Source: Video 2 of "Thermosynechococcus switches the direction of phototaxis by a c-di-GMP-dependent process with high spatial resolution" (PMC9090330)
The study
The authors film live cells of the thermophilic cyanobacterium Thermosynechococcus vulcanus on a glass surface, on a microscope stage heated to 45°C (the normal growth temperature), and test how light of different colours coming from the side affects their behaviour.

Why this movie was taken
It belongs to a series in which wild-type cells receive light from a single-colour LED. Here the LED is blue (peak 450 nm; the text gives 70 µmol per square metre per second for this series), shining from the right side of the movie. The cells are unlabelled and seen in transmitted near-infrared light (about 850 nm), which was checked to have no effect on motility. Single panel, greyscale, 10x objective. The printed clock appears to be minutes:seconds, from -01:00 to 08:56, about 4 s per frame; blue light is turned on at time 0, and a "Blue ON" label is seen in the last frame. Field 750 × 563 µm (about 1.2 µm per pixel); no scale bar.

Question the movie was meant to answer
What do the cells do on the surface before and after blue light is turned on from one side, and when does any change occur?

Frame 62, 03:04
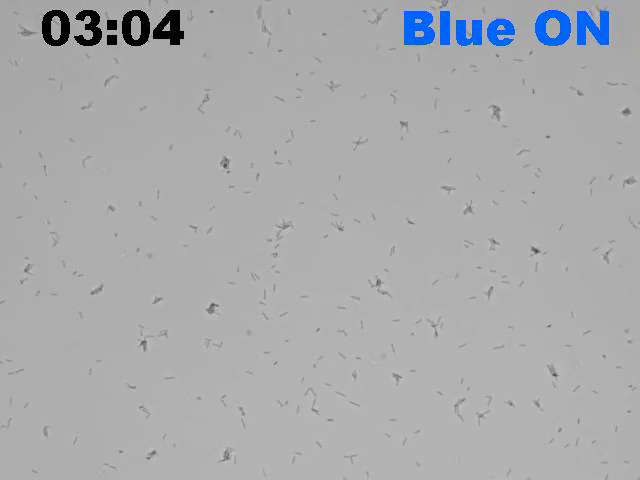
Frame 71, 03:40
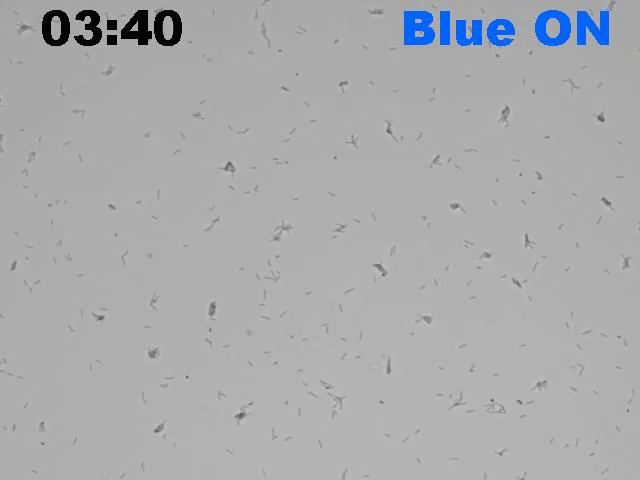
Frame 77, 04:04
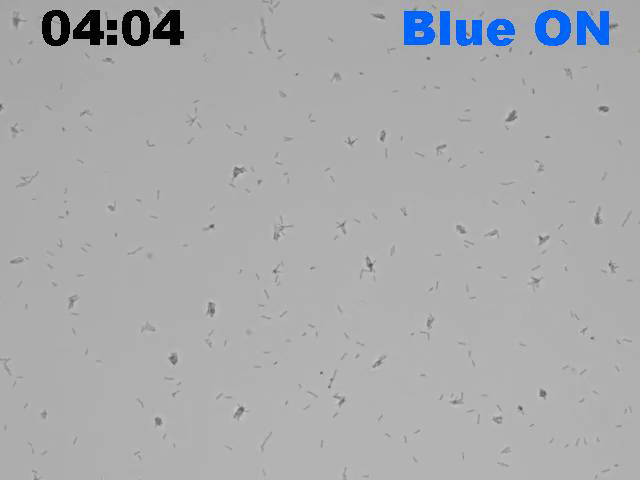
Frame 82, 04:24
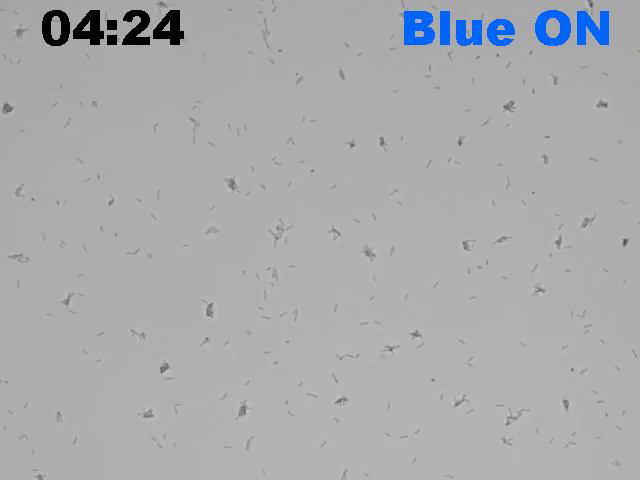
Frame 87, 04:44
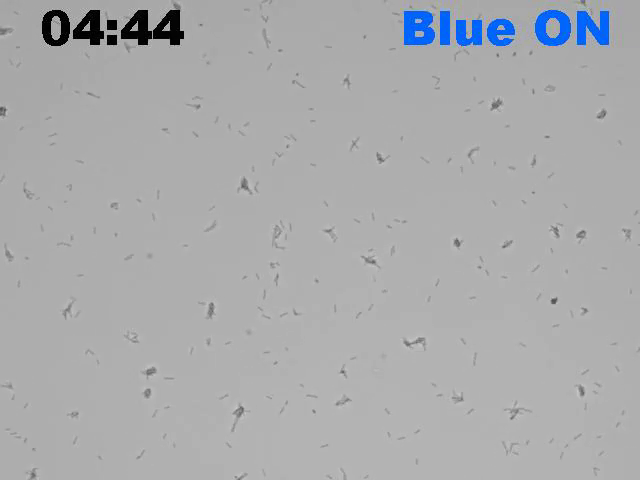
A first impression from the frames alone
Motile and non-motile cells sort themselves: knots collect the crawlers and leave the fixed rods. About 80 lone rods are fixed at any time, while motile lone rods fall from about 290 to about 50. By the end, the lamp-side surface holds compact knots plus sparse rods that sit in the same places for minutes. Inference: joining needs active pili on the recruit, or fixed rods grip glass more strongly than a knot can pull. Ordinary sticky aggregation should also take up passive cells touched by a knot. Clonal cells would then be splitting into two behavioural classes.

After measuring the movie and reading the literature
Passing clumps displace about half the stuck cells
Under blue light the crawling single cells dwindle as moving clumps form while the number of stuck cells stays steady, but the clumps do not simply spare the stuck ones: in 54 of 114 contacts scored in one movie the stuck cell's spot was empty afterwards, about three times the rate without a clump.

First, what could not be tested: how often a moving rod is captured per knot contact, whether a displaced rod was captured or only dislodged, and whether fixed rods are alive or have pili. The claim of two behavioural classes needs these.

Clonal cyanobacteria under blue light gather into small crawling knots. The first reader saw moving single rods disappear while about 80 fixed rods stayed, and proposed that knots collect movers and leave a non-motile class.

The counts hold. Between frames 21 and 136 fixed singles stay at 62-79 while unfixed singles drop from 251 to 50. A pixel-persistence test agrees (85-96, none in a shifted control), with negligible drift. A flat fixed count also occurs in green light, where unfixed rods fall less.

The reader's key check was to score contacts. Of 114 encounters between a knot and a fixed rod, 60 left the rod in place and 54 ended with its spot empty. That 47% compares with 15% over matched times without a knot; for rods settled 80 s or more, 43% against 16%. The strips show both outcomes. Knots therefore do not simply spare fixed rods. Longer-settled rods seem harder to displace, but the trend is weak: 11/17, 23/43, 20/54, and 7/12, 15/29, 15/40 when strict overlap is required.

Is it one lasting group? Of 78 rods fixed at the end, 30 sites had been held since frame 1 and 48 began later. Twelve clean state changes were found within tracks, seven settling and five setting off. This suggests exchange, but the 48 may be too high: small shifts count as arrivals, and pilus-less ΔpilB rods, which cannot crawl, also lose their spots. Residents match moving rods in size and contrast, which does not show that they are alive.

The best reading is a graded, partly reversible grip on glass that knots can often but not always overcome. Grip, as the cause, is inferred. A resident non-motile or dead subset remains possible.

Under green plus blue, movers decline in the same way in two movies, and in Video 4 86 of 137 contacts end in loss, without a matched baseline. ΔpilB cells do not condense.

The paper reports randomly moving microcolonies here and, under green plus blue, about 30% of cells staying single (Figure 6B). The figure of the blue experiment does not count fixed rods. The nearest known work finds partial uptake of non-aggregating Synechocystis cells into flocs; Neisseria sorts by pilus density. What is left is a modest new case from one blue-light movie.

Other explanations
1) Two stable behavioural classes, fixed rods lacking active pili (about 12%). For: about 30 of 78 end-fixed sites held from frame 1, some rods surviving several contacts, few direct state changes. Against: 54 of 114 contacts end in loss, and at least a few rods switch. A rod without pili could still be dragged away, so the losses refute sparing, not the absence of pili.
2) The fixed pool is mostly dead cells, debris or loading damage (about 18%; plausible for part of the resident 30). For: present from frame 1. Against: long-resident rods match unfixed ones in contrast and size (peak 18.3 against 17.2, area 18.5 against 19 px), which does not test viability, and a few settle after crawling.
3) Unselective stickiness, with motile rods depleted faster only because they meet knots more often (about 10% separately; overlaps the best explanation). It needs a per-contact rate for motile rods, which I could not obtain.
4) Artefact. Rejected for the counts (shifted control 0, no drift). Not rejected for turnover: identity is by site, so small shifts inflate it, while a newcomer or knot cover at an old site deflates it.

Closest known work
Nearest: PMC6755745 (opened), Synechocystis flocs. Same: blue light promotes aggregation; non-flocculating Δhfq cells are incorporated into loose wild-type flocs but are rare in dense regions, so passive cells can be partly taken up. Differs: mutants in culture, no single-rod contacts.
PMC4625442 (opened): Neisseria gonorrhoeae sorts by pilus density; non-piliated bacteria did not interact with piliated ones and were expelled. Engineered strains, not clonal cells.
PMC5340875 (opened): Synechocystis single-cell tracking measures a fraction of motile cells, about constant with light flux; no knots.
PMC8609350 (opened): review; heterogeneous colonies as an open modelling topic.
PMC4565587 (not opened; abstract only): pili-driven clustering of gonococci.
Left as new: contact outcomes of fixed rods with moving knots in clonal wild-type T. vulcanus under blue light, in one movie.

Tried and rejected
MISSING TESTS: capture per contact of motile rods (track births and losses at knots, 63 and 84 from frame 17, are confounded by segmentation breaks); capture against dislodging; viability; pili; a second blue-only movie.
Rejected method: template-match loss as a sign of motility. ΔpilB rods lose pose faster than wild-type fixed rods with little collective drift (confined objects step 0.39-0.71 px per frame, 0.23-0.41 in the blue movie), so passive jiggle can mimic departure. Site occupancy is less sensitive but shows the same in ΔpilB (17% of frame-1 sites last to the end, 28% in blue; ΔpilB chance occupancy 11-13%). This counts against reading turnover as behavioural switching. It hints that fixed wild-type rods hold tighter than pilus-less ones, but density and movie differ.
Segmented darkness falls (136,744 to 119,529 by frame 121) while the knot share rises from 20% to 71%, so some singles may have left the surface or field instead of joining knots, or knots hide cells by overlap.

